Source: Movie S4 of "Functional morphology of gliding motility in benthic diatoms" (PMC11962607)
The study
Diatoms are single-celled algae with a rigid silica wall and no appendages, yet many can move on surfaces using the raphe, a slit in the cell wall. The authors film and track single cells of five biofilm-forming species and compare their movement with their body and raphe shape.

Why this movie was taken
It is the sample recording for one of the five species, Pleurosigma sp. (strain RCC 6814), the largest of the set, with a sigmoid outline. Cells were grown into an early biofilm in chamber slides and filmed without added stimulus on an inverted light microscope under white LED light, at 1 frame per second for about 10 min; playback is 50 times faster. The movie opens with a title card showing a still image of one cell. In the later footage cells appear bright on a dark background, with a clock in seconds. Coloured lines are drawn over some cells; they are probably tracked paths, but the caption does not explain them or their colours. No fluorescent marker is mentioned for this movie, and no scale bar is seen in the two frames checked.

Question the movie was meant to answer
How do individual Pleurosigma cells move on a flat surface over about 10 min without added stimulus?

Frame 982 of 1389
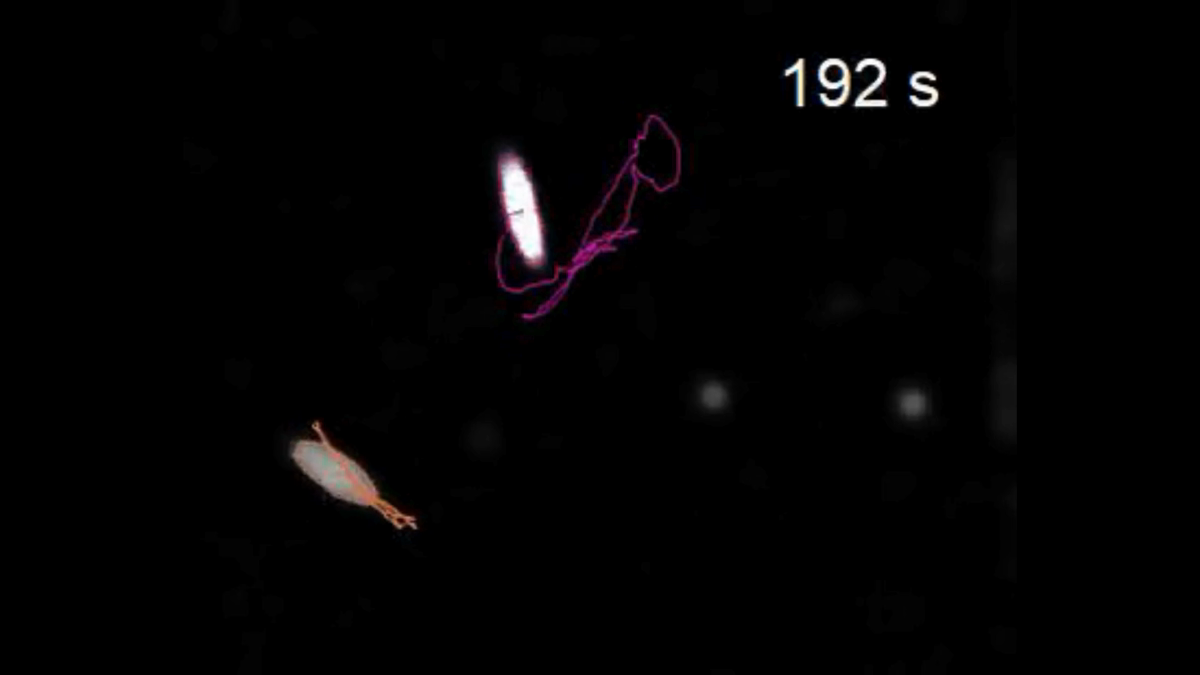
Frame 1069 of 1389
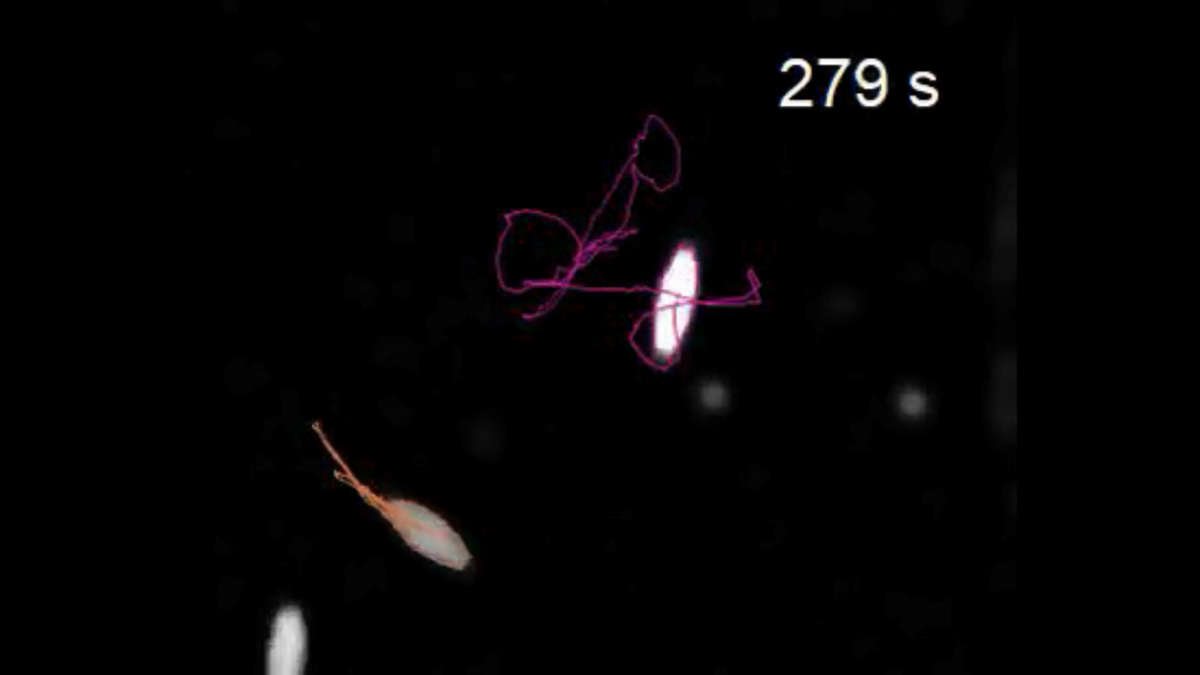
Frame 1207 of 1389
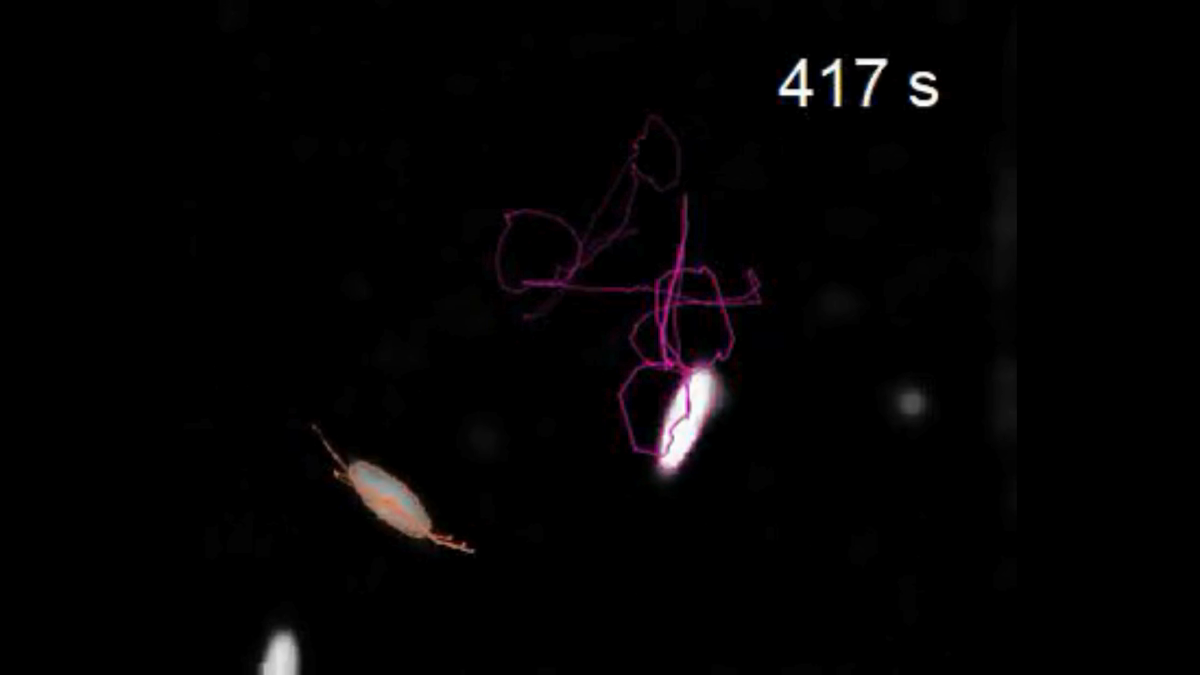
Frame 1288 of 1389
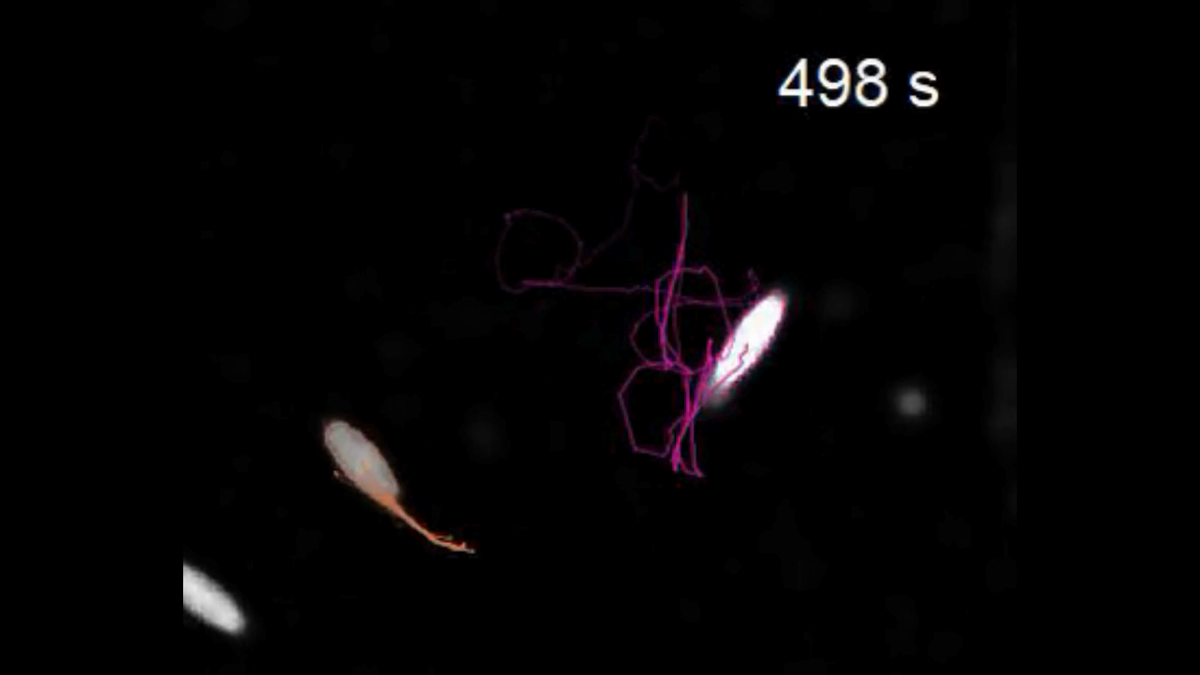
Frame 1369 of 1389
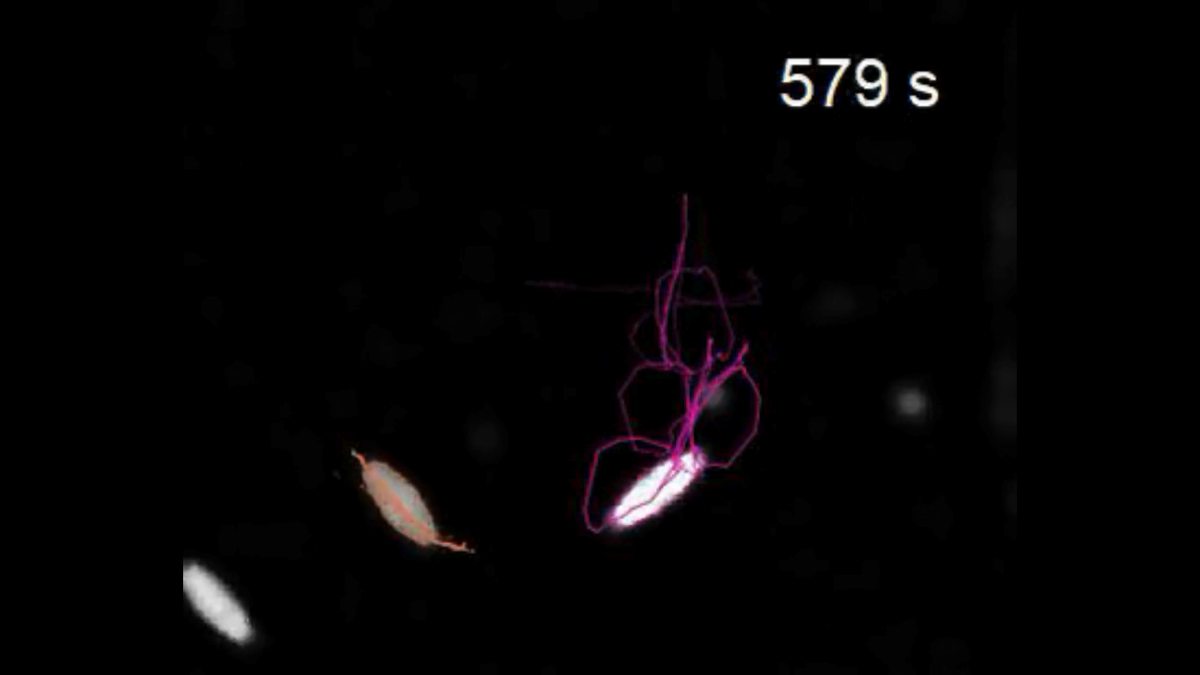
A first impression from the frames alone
Pivots sweep one pole several times faster than the cell ever glides. Seen: during pivots the free pole moves about half to more than one body length between clock updates 3 s apart, so up to roughly 25 µm/s for a 70–80 µm cell. Straight strokes run at about 4–9 µm/s. The other pole stays almost in place and the outline narrows at the fastest moments. Raphe traction acts mainly along the cell, so a fast sideways sweep is not simply gliding. Inference: traction close to the fixed end could be amplified by the long rigid valve acting as a lever, or a stretched mucilage strand could recoil when another grip fails. A roll toward the cell edge might free the rest of the raphe first.

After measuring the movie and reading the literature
Pivoting diatoms swing faster than they glide
When a Pleurosigma cell pivots on one tip, its other tip can swing up to about three times faster than that cell was seen to glide, and in many swings the cell looks narrower, perhaps because it rolls; what drives the swing was not tested.

Untested first: no image here shows surface contact, no motor was inhibited, and decoded frames are 3 s apart. What drives the swing cannot be decided from this movie.

What is seen is clear. Pleurosigma is a rigid cell about 75 um long that pulls itself along on strands from its raphe slit. The tracked cell repeatedly holds one tip nearly still and swings the rest of its body through a wide arc. After correcting the zoom to 2.84x, its straight glides never exceeded 11.6 um/s over 3 s, while the free tip beat this in 16 of 20 pivot steps and reached 36 um/s; the other tip stayed below 5. The wide view gives the same event at 38 um/s. Debris does not drift. Sixteen of 18 other pivoting tracks beat their own fastest glide, with a median ratio of only 1.8, and 6 of 18 exceed the paper's own fastest Pleurosigma speeds of about 18.5 um/s. Seminavis shows it in 8 of 31 pivot steps; Halamphora and Cylindrotheca do not in their movies.

The outline narrows below 0.9 of its usual width in 10 of 16 large swings, more than time-shifted controls in seven tracks. A partial roll is the simplest reading. It does not come first: only 2 of 16 were narrow beforehand, and 6 of 16 never narrowed.

A fast tip does not need a fast motor. At 0.57 rad/s, a contact 20 um from the held pole moves no faster than a gliding cell. This lever account leads at about 50%. Recoil of a stretched strand stays at about 30%, because 9 of 16 swings are largest in their first step; 7 of 16 build up, and several stay fast for 6 s. Imaging at 50-100 frames per second with contact contrast would separate them.

The paper already defines the pivot, uses unequal pole speeds to detect it, and plots its turning rate; times cell length, that rate implies a tip faster than the mean glide. It links pivots to changes in adhesion and mentions tilting in other species. I did not find the pole-to-glide comparison or the narrowing. PMC13056149 explains sharp turns in Craspedostauros by contact on a short terminal raphe segment, but finds slower cells in tight curves; here the centre outran gliding in 8 of 20 steps of one cell. This is a quantitative extension of a known behaviour, with an untested cause.

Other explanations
1. Elastic recoil of stretched mucilage after a grip fails: about 30%, alone or as the start of the swing. For: 9 of 16 swings are largest in their first 3 s step (e.g. 4, 97, 70, 17, 13 deg). Against: 7 of 16 build up first (e.g. 4, 29, 84, 47); rotation often stays high for 6 s and passes 130-160 deg. 3 s sampling cannot exclude it.
2. Pulling through a contact at the free pole or on a neighbour: about 5%; the zoomed cell swings in empty space, but transparent strands would be invisible.
3. Water currents: about 5%; debris is still and swings go both ways.
4. Tracking artefact: < 3% for the zoomed cell, seen by eye and in two views; higher for short wide-view tracks.
5. For the narrowing alone: partial roll about 70%, tilt, illumination, threshold or saturation about 30%; it is missing in 6 of 16 swings.
Remaining probability: mixtures or causes not considered.

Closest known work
PMC11962607 (source; opened): has the pivot state, unequal pole speeds as its definition, and turning rates. Left as new: measured pole speed against glide maximum, and narrowing in 10 of 16 large swings.
PMC13056149 (opened in passages; Craspedostauros australis): nearest mechanism. Cells tip up onto the terminal third of one raphe branch and pivot around a short raphe segment; a traction model gives rotation. Differs: there cell velocity falls with path curvature (rho -0.73); here the centre exceeds the glide maximum in 8 of 20 pivot steps of one cell. I did not test the curvature relation over all Pleurosigma tracks, and 12 of 20 steps do not exceed it.
Abstract or opening only: PMC11420354 (myosins in C. australis), PMC10547550 (force and EPS trails), PMC6517400 (mucilage trails). Gutierrez-Medina 2022 on elastic force was seen only as a citation.

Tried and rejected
My first report said many swings ramp up and called recoil less likely; counting all 16 gave 9 largest in the first step and 7 later, so I withdrew that and raised recoil to 30%. Roll-before-swing rejected (2 of 16). The broad claim that the cell centre outruns gliding narrowed to 8 of 20 steps of one cell. Template matching to place the zoom failed. Nominal 2.5x scale rejected. A -83 deg step was an orientation ambiguity, corrected to +97. Polyline fits to the drawn track for 1 s timing are not unique, and one was clearly wrong: not used as evidence. First cross-species run had a wrong Seminavis scale, redone in a check.

